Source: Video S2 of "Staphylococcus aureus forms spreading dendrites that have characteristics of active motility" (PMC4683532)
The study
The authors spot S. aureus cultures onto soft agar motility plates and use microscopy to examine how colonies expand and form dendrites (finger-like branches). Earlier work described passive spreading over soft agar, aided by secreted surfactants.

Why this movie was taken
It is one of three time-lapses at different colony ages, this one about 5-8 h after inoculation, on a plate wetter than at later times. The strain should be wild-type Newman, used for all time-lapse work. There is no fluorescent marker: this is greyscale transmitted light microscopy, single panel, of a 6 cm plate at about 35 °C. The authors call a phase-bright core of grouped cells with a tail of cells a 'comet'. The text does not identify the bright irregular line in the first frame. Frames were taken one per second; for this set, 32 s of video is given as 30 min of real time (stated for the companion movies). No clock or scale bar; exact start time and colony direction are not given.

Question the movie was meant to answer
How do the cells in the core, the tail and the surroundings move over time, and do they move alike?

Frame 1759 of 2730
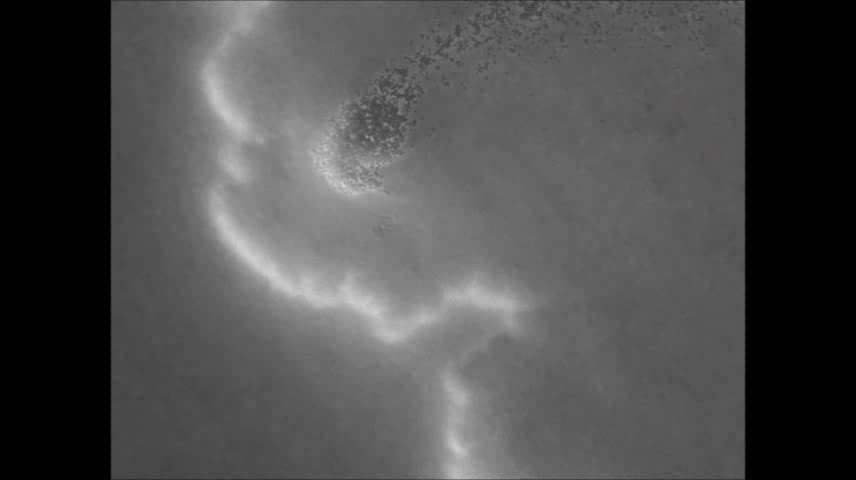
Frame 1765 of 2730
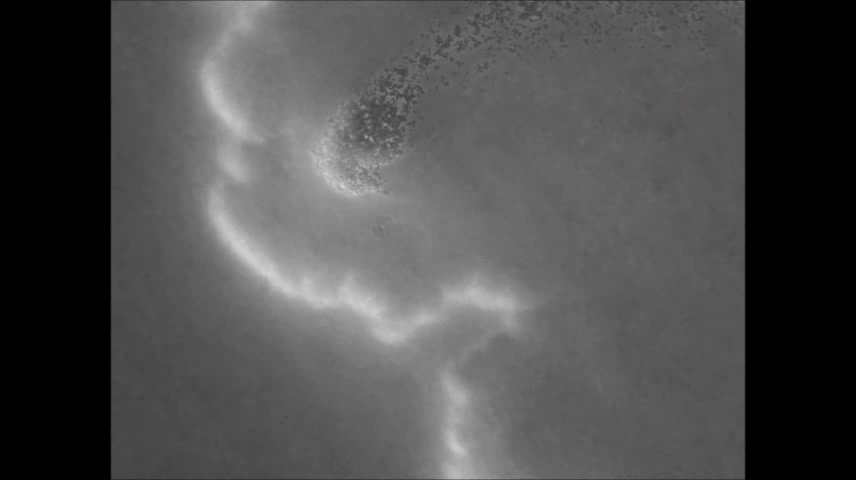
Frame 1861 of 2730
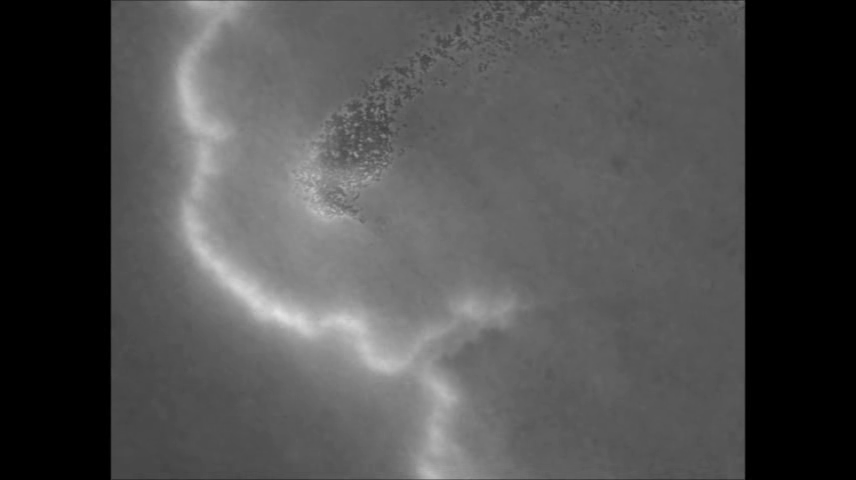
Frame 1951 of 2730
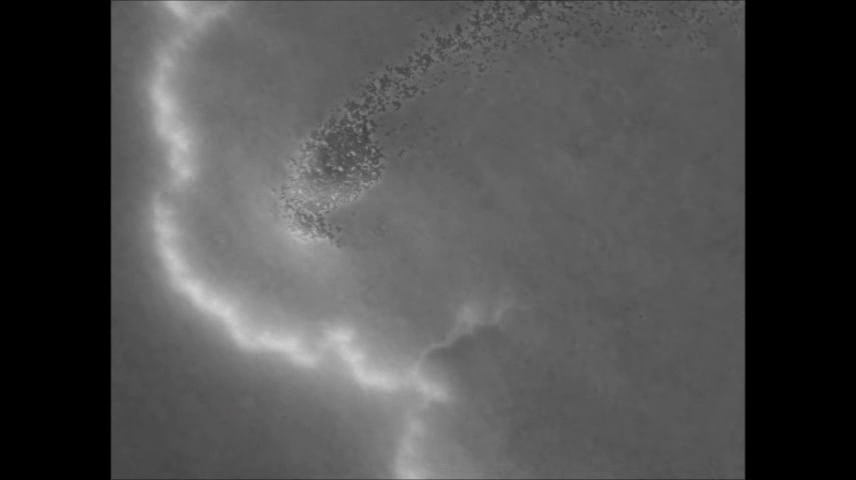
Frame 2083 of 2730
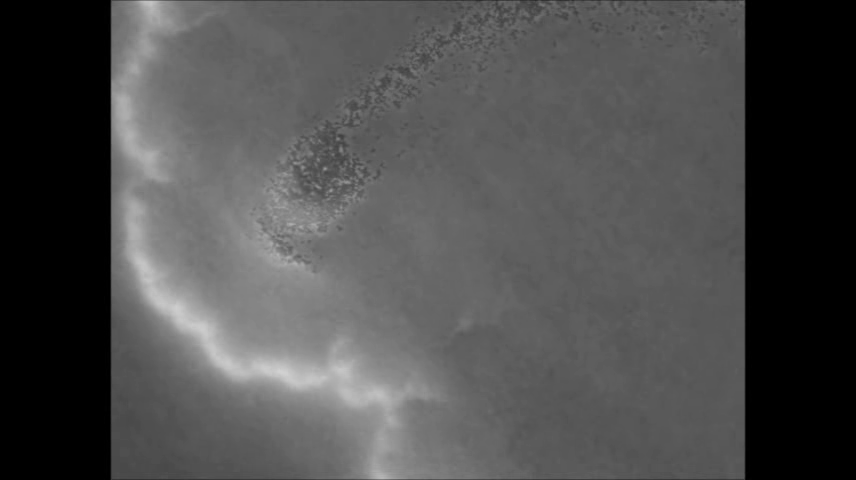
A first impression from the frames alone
The comet head splits, and the daughter group briefly has its own bright leading edge. Seen: the single bright crescent breaks into a grainy zone with a hooked point (1759-1951). A gap of sparse cells opens behind the point, and by 2258-2491 it is a separate arc with its own bright edge and diffuse glow ahead. It keeps the old diagonal heading and moves faster than the core while the core turns. It then dims and breaks up. The hook appears hundreds of frames before trail cells are visibly swept (about 2150), so the visible sweep cannot have started the split, although a weaker earlier current could have. Inference: this may be an abortive branching event, with a minimum group size or fluid volume needed to remain a comet. The background describes dendrites but not how a head divides.

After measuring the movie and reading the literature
A moving bacterial comet tears its front off
In one comet in one movie of Staphylococcus aureus on soft agar, part of the leading rim of a moving clump pulled ahead and later broke away as a small group, and this began about 300 to 500 frames before a sideways flow could clearly be seen in the comet's tail.

Staphylococcus aureus has no known motor, yet on soft agar small heaps of cells ('comets') travel outward and leave a trail. The source paper describes the core of this comet as moving 'without losing cohesion or mass'. In this one comet, part of the head's rim came away. This is one event in one of two comet movies (S3's head stayed whole in 18 sampled frames), and the force behind it could not be tested.

The first reader saw a hooked point leave the head and become a small separate arc. That holds. Of 77 hook patches tracked back from frame 1861, 68 pass a round-trip check to 1561, and they lie on the comet's own bright crescent, so it was not a raft the comet ran into. Separation from the core is fixed at 39 px from 1421 to 1621 and then grows to 62 px by 1821. The split begins near frame 1640, over 100 frames earlier than reported.

It proceeds in steps. The hook outruns the core (about 35 against 22 px per 100 frames), slows to the core's pace at about 2040-2280, then reaches 45 while the core stays near 20. The hook keeps its diagonal heading while the core swings from about 40 to 9 degrees below leftward. The band between them is nearly empty after 2460.

Did the sideways wave do it? Probably not the start: the far tail was quiet at onset (5-6% of patches moving), and a stricter measure finds 0-2% moving through 1961 but 22% at 2201 during the sweep. Against this, the looser measure shows 18-30% of far-tail patches above threshold at 1781-1941 with small, mostly rightward medians, and a current touching only the rim is not excluded. The completion overlaps the wave and cannot be separated from it.

Parts of the reading are weaker. The daughter's bright edge is inherited from the old crescent. Its fading cannot be read as being too small, since the core crescent and the film line dimmed too. A minimum size is untested.

The reading I prefer is that a weakly held rim was drawn ahead and then left behind by the turning core. The pull of the film is inferred; the film line kept a steady distance of about 124-132 px through 2361, which does not support a film closing on the hook, and turning of the head before onset may have contributed.

The paper does not report the division in what I read or viewed. Moving clumps that split are known in other bacteria; I found no account for S. aureus comets. It is a modest qualification of the cohesion claim for one comet.

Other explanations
(1) The right-angle wave started the split: unlikely (about 10-15%). Divergence starts near 1640; directed tail motion is weak at about 2021 and clear at about 2181-2201 (81% of 27 near-tail patches at 2181; 22% of 138 far-tail patches at 2201). A current acting on the rim alone, ahead of tail motion, is not excluded, and a check's looser measure is above its onset level at 1781-1941. 
(2) The wave or a wetter plate turned the core and completed the separation: plausible for step two (about 50%, compatible with the main reading). Core heading falls from 34 deg (1971) to 9 deg (2541), overlapping the sweep. 
(3) Abortive branch with a minimum viable size or fluid volume: untested, about 10-15%. One daughter group; its fading is confounded, as the core crescent dimmed earlier and the film line dimmed or left the frame (109 to 22 above background). 
(4) Separate raft overtaken: against it, round-trip tracks to 1561 and one-way tracks to 1421. 
(5) Stage jump or focus: the jump translates the image; separation was already growing at 1661-1741 and is 52 and 54 px on its two sides.
(6) Simple turning of the head: the hook direction rotates 70 to 92 deg at constant distance in 1421-1621, so turning was under way before the tear and may have helped cause it. Not separable with one event.

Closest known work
Nearest opened: PMC8481357 (passages around split/fission/tear/break): moving Flavobacterium johnsoniae microcolonies are tracked through merging and splitting, and the paper cites P. aeruginosa microcolonies that merge and split. Same: a moving clump divides. Different: other organism, known motors, no comet rim or film front. 
PMC4683532 (opened, source): same comet; reports later dispersal by the wave and cells shed under added fluid, not a tear that begins before the visible wave. 
PMC5501909 (opened for comet/split/branch/detach passages): comets emerge, seed cells, stop; no head division in those passages. 
PMC11323471 (opened for comet passages): S. aureus dendrites with mucin, cites comets; no head splitting in those passages. 
PMC10327653, PMC10540860 (not opened, seen): surfactant flow and tendril branching in P. aeruginosa; leads only. 
What is left as new: one measured division of an S. aureus comet head, with its timing relative to the wave.

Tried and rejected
First backtracks across the 1761 jump used a wrong 79 px offset and gave impossible positions; replaced in checks. Forward tracks of hook patches from 2241 stuck to static texture; later hook motion uses fresh 30-frame windows. A check front bins after 2061 mix hook and core or have too few patches; not used. Its front bins at 1541-1661 (30-32) are faster than the deeper bins (21-29), while the tracked hook patches at 1541-1581 are slower than the core: the front of the crescent and the hook patch are not the same place, so onset could be earlier for other parts of the rim. A check hook positions after 2241 are hand-placed. A check uses whole-pixel steps, detects only motion above a few px per 100 frames, and has few right-flank patches (6-80). Independent matches in a check differ from the tracks by up to about 6 px/100 frames. In S3 the largest bright component falls from about 380 to 291 px late on, with small bright specks appearing; I read these as tail specks because no group moves off in the sampled crops, but did not track them. No micrometre speeds are given, as S2 has no scale bar.

